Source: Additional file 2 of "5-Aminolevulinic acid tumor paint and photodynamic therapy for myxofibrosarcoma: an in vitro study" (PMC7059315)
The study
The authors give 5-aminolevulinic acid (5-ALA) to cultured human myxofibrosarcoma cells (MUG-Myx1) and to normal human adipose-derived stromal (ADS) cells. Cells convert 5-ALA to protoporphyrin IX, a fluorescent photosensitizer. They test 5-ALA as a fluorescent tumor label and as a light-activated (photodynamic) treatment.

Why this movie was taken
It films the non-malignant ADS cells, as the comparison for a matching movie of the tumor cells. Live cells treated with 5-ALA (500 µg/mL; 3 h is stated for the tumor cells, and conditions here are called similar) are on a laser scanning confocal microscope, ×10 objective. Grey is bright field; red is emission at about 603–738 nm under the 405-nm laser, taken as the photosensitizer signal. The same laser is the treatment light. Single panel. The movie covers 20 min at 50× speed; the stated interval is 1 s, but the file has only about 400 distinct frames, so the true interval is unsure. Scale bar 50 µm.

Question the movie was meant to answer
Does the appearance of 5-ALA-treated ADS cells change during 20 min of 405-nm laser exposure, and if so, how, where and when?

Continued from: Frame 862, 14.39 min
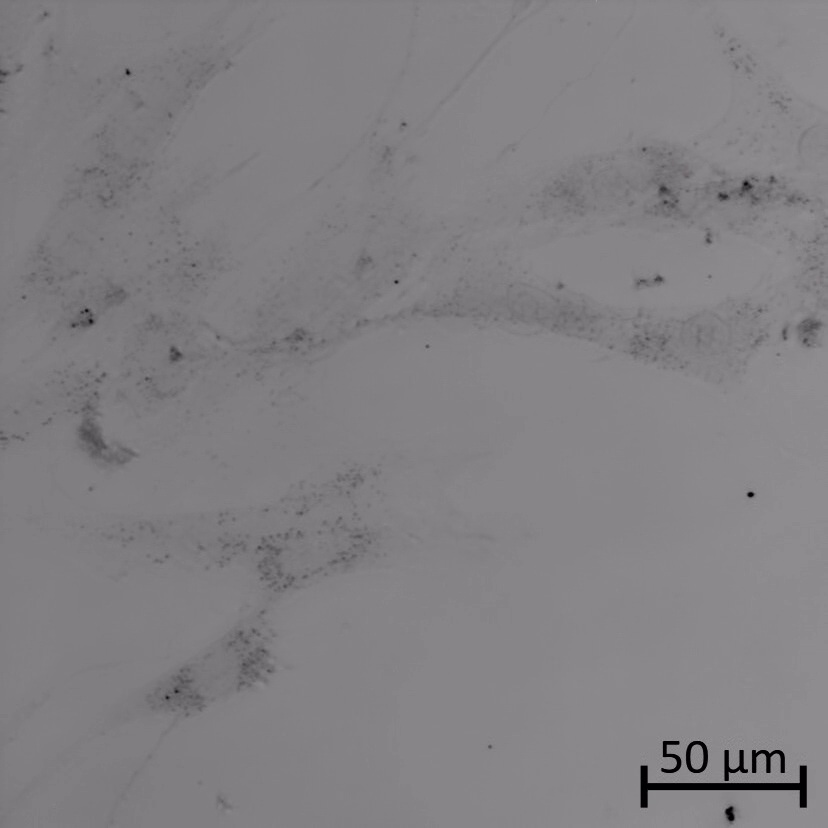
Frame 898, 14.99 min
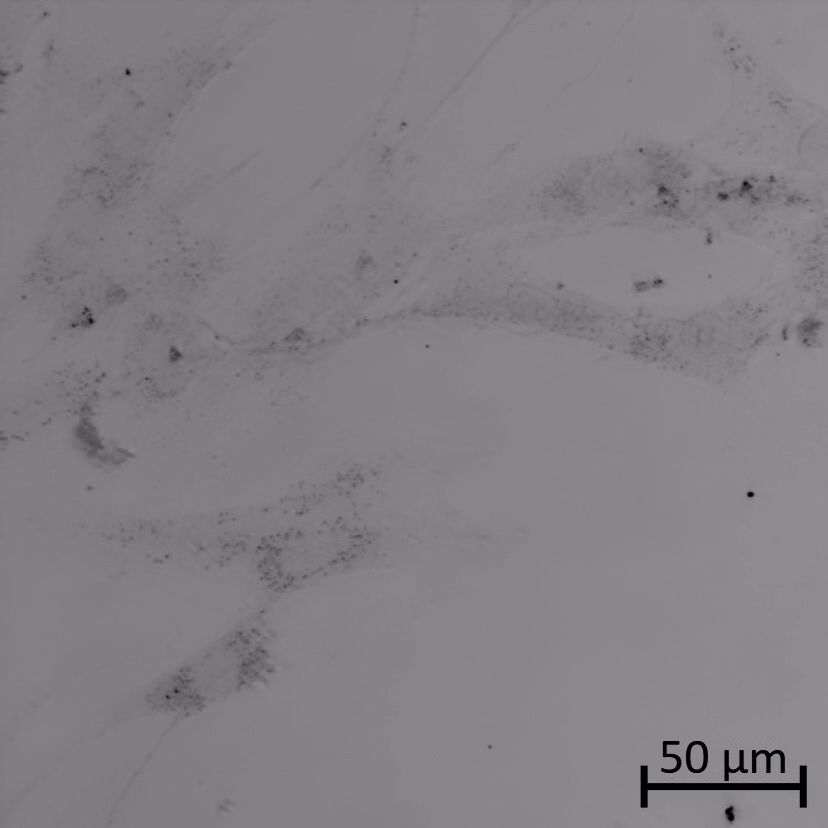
The slow contraction goes on at the same pace, so this half minute adds little. The dark spot on the margin of the granular cell across the gap advances about another 1 µm, its granule cluster and the process tip of the upper granular cell each move by a few tenths of a micrometre, and the lowest cell's granules barely shift. The nuclear outline in the cell across the gap is slightly clearer, with fixed specks equally sharp. There is no blebbing, rounding or detachment, and no photosensitizer signal returns.

About 15 minutes of exposure, nearly half of it after the signal had faded to background, has therefore not destroyed these cells, but a few of them have become smaller in outline and denser. Mitochondrial injury or delayed death would not necessarily show in this time.

Loose material also moves. The tail of the crescent-shaped clump creeps slightly farther, the clump between the right-hand cells turns, and the fragment beside the lowest cell shifts a little. The particle shed earlier has almost stopped, perhaps because it has settled or caught on the dish, or because the weak flow has slackened.

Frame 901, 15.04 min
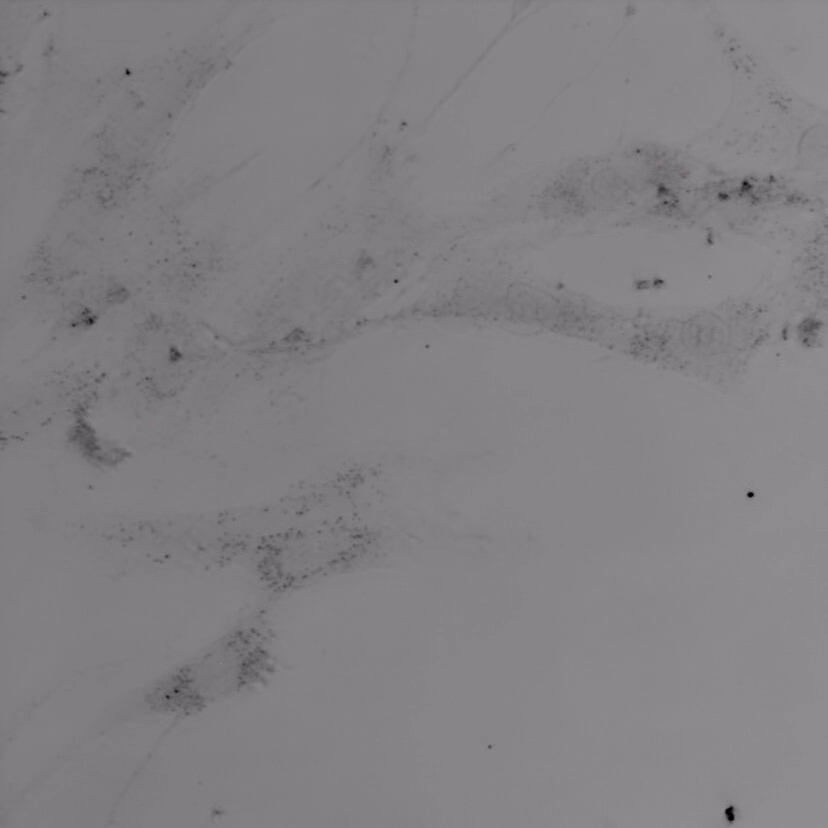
The stromal cells show no abrupt response across this nominal three seconds. They remain attached, the granules and process tips that have been creeping inward move by only a few tenths of a micrometre, and no photosensitizer signal returns.

The loose material jumps in one step. The fragment near the lowest cell is displaced, the crescent-shaped clump changes shape, a small speck near the process tip of the upper granular cell lies slightly farther out, and another speck, probably floating debris, appears among the upper processes. The jump coincides with the scale bar vanishing. The similar step at 10.03 min also came with a scale-bar switch, so the recording was probably joined from segments of about five minutes, although the switch at 5.01 min brought no such jump. Unrecorded time may therefore separate these frames, and the jump gives no reliable speed. The cells' small displacement across the same join suggests that any missing interval was short compared with the minutes over which they are contracting.

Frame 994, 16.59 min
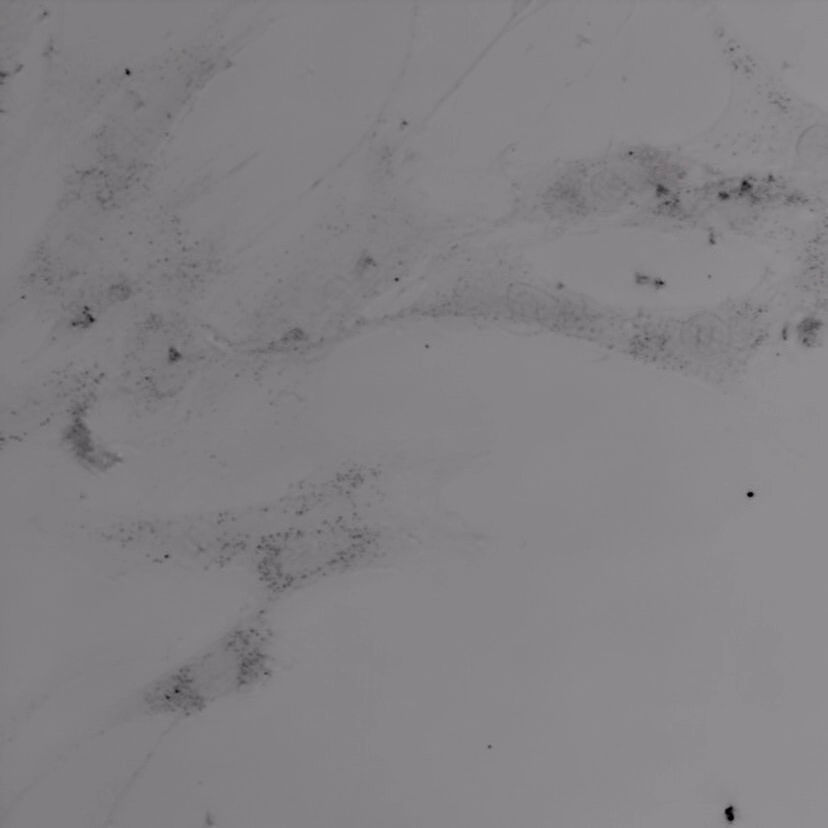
The granular cell across the gap withdraws part of its spread margin. Between about 15.4 and 15.9 min the thin sheet that reached toward the middle of the group gives way to a clear space with a curved edge, leaving a few threads still attached. By 16.59 min small rounded outlines are starting to form along that edge. The dark spot on its other margin moves nearly 3 µm farther in, the granules are denser, and a round nuclear outline stands out. A retracting sheet, anchored threads and edge bulges suggest a contracting cortex with weakening adhesion. In other work, photodynamic treatment of endothelial cells raised myosin light chain phosphorylation (cited in PMC10818370), which would drive contraction; whether that happens here is unknown.

The fine process on one side of the upper granular cell pulls back by about 1–2 µm and fades, and the granule border in the lowest cell moves in by a little under 1 µm. Clear slits lie where the brightest cell's process meets the left-hand cells and along the margin of the upper-left cell, consistent with neighbours pulling apart. The brightest cell's probable nucleus is no clearer than before, and fixed specks stay equally sharp, so this is not a general focus change. No photosensitizer signal returns.

The granular clump below the left-hand cells shifts slightly, and the clump between the right-hand cells turns; both behave like loosely held debris.

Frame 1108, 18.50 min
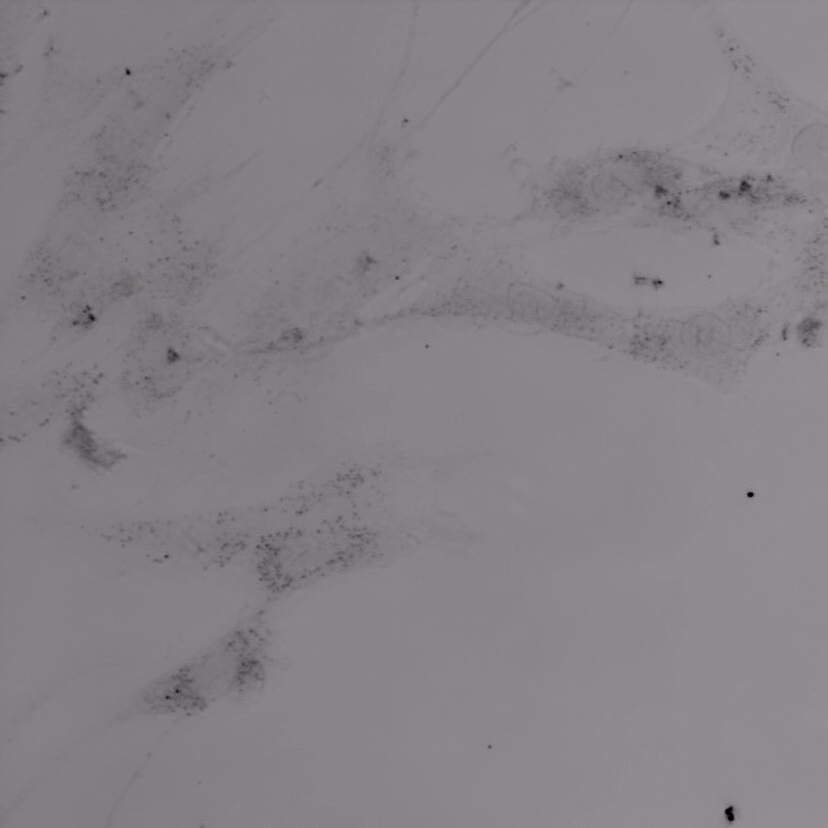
The granular cell across the gap is now blebbing at its retracting margin. Rounded outlines, each about 5 µm across, become distinct along the edge from about 17 min, and two or three are plain by 18.50 min. Blebs form when membrane lifts off a contracting or damaged cortex, so this is the clearest sign yet of stress in any cell here, although folds of a withdrawing sheet could look similar. The dark spot on the same cell's margin moves about 3 µm farther in, and the cell keeps becoming denser around its nucleus.

Other cells retract without blebbing. The granule border in the lowest cell moves in by about 1.5 µm, and the process tip of the upper granular cell by more than 2 µm. The clear slit along the upper-left cell widens, leaving a thin strand where its edge had been, probably because the edge stays anchored while the body draws in. The brightest cell keeps its outline and the same nuclear contrast, and no photosensitizer signal returns. Most cells stay attached after about 18 minutes, but they are not all unaffected.

The clump between the right-hand cells swings to a tilt and back while staying in place, so it is probably loosely tethered debris. The fragment near the lowest cell drifts out of view, and the crescent-shaped clump barely moves.

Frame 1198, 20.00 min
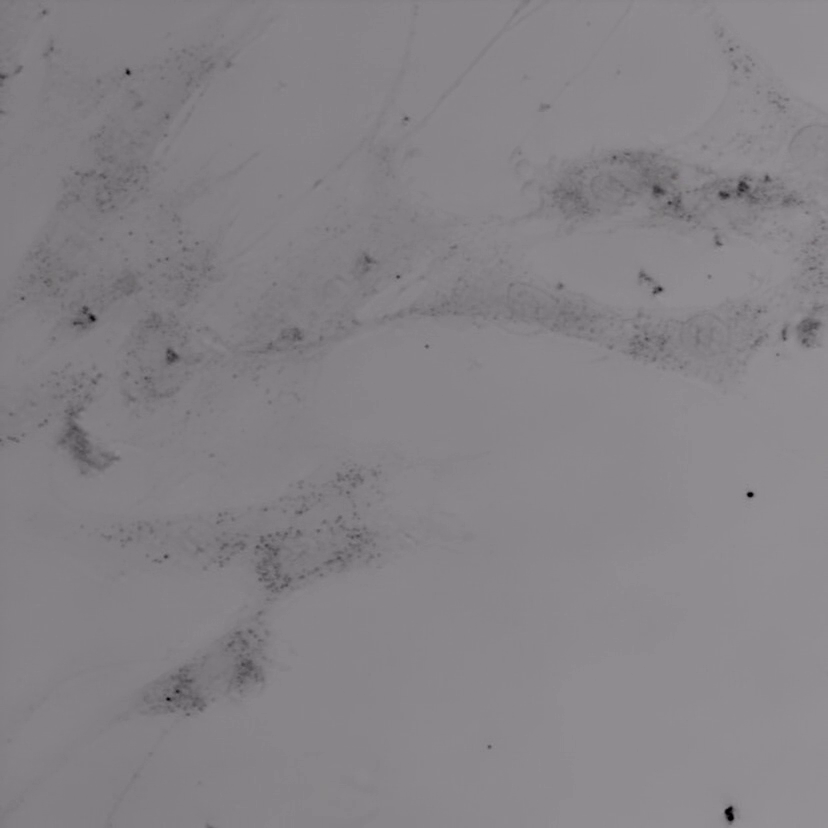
The stromal cells end about 20 minutes of exposure still attached, but several have drawn in and one has bleb-like bulges. In the granular cell across the gap the rounded outlines persist and a second becomes more complete, the margin spot moves another 2 µm and the granules are packed more densely than at any earlier time. The process tip of the upper granular cell withdraws a further 1.5 µm and fades, while the lowest cell slows. The strand beside the upper-left cell is more sharply separated from the cell body. The brightest cell, which began with the most photosensitizer, keeps its outline, and its probable nucleus does not change. Loose material moves too: the clump between the right-hand cells tilts again, and a speck among the upper processes drifts.

Across the movie, the cells first lose a weak signal, probably by porphyrin bleaching, and then some of them slowly contract. Because the change follows the bleaching, delayed photodynamic injury is plausible. However, the cell that changes most showed little photosensitizer over its body, so cumulative 405-nm light, heating or culture conditions, and natural motility remain alternatives. Without a viability marker or later imaging, neither attachment nor blebbing decides survival.

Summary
Adipose-derived stromal cells convert 5-ALA to protoporphyrin IX, which under 405-nm light makes singlet oxygen and is itself bleached. At 0.00 min the cells are spread and carry a weak, uneven photosensitizer signal, strongest in the cytoplasm around probable nuclei. It falls to half in about 1–2 min in most cells and about 3 min in the two brightest. By 5 min those two keep about a fifth to a quarter and the others almost none. It merges with background by about 8.9 min and does not return. Photobleaching is the simplest explanation, although autofluorescence may contribute.

A slower response follows. Granules begin to creep toward cell centres within the first five minutes, and from about 10 min several cells visibly contract. The granular cell across the gap from the brightest cell compacts, pulls back a thin sheet at about 15.4–15.9 min, and forms rounded, bleb-like outlines about 5 µm across from about 17 min. The lowest cell's granule border moves in by about 7 µm, and a fine process tip of the upper granular cell withdraws by about 10 µm. Specks fixed to the dish keep their place and contrast, so neither stage drift nor focus change explains this. Loose clumps also drift and turn, with jumps at probable joins near 10 and 15 min.

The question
Yes, the cells' appearance changes, in two stages. Photosensitizer signal disappears from all labelled cells, mostly between 0.00 and 5.01 min. Then a minority of cells slowly contract and one probably blebs, most plainly from 12.5 to 20.00 min, at cell margins and in granule clusters. Most cells stay spread and attached, and none is seen to burst or detach. In the matching tumor movie, smooth rounded outlines also enlarge at cell margins, so the stromal cells are not clearly free of that kind of change, though it is limited to one cell here. The movie cannot tell photodynamic injury from 405-nm phototoxicity, culture conditions or ordinary motility, because no 5-ALA-free or unexposed control is shown. It also lacks a viability marker and later imaging.

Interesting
1. The cell that compacts and blebs carried little photosensitizer over its body, while the brightest cell kept its outline. Differences in adhesion, cell health or light sensitivity may matter more than starting porphyrin. Blue light alone raised oxidative stress in suspended adipose-derived stromal cells in other work (PMC12346127, at 455 nm), whereas a low 405-nm dose did not alter mesenchymal cell viability (PMC6073131). I am confident of the mismatch, not its cause. Light without 5-ALA, and dose series in single cells, would test it.

2. Contraction begins during bleaching and continues after the signal has gone. Actomyosin contraction, lost adhesion and slow cytoskeletal damage are possible. Photodynamic treatment of endothelial cells has been reported to depolymerize microtubules and raise stress fibres and myosin light chain phosphorylation (cited in PMC10818370). I am confident of the displacements but unsure of the cause. Actin and microtubule dyes with a Rho-kinase inhibitor would help.

3. Probable nuclear outlines sharpen: in the brightest cell mainly between 5 and 12 min, then level off, and in the compacting cell up to 20.00 min. Cytoplasmic thinning, organelle withdrawal or nuclear change could each do this. My confidence in a real change is moderate, because fixed specks stay equally sharp. Z-stacks with nuclear and membrane labels, then viability imaging at 24 h, would separate these.

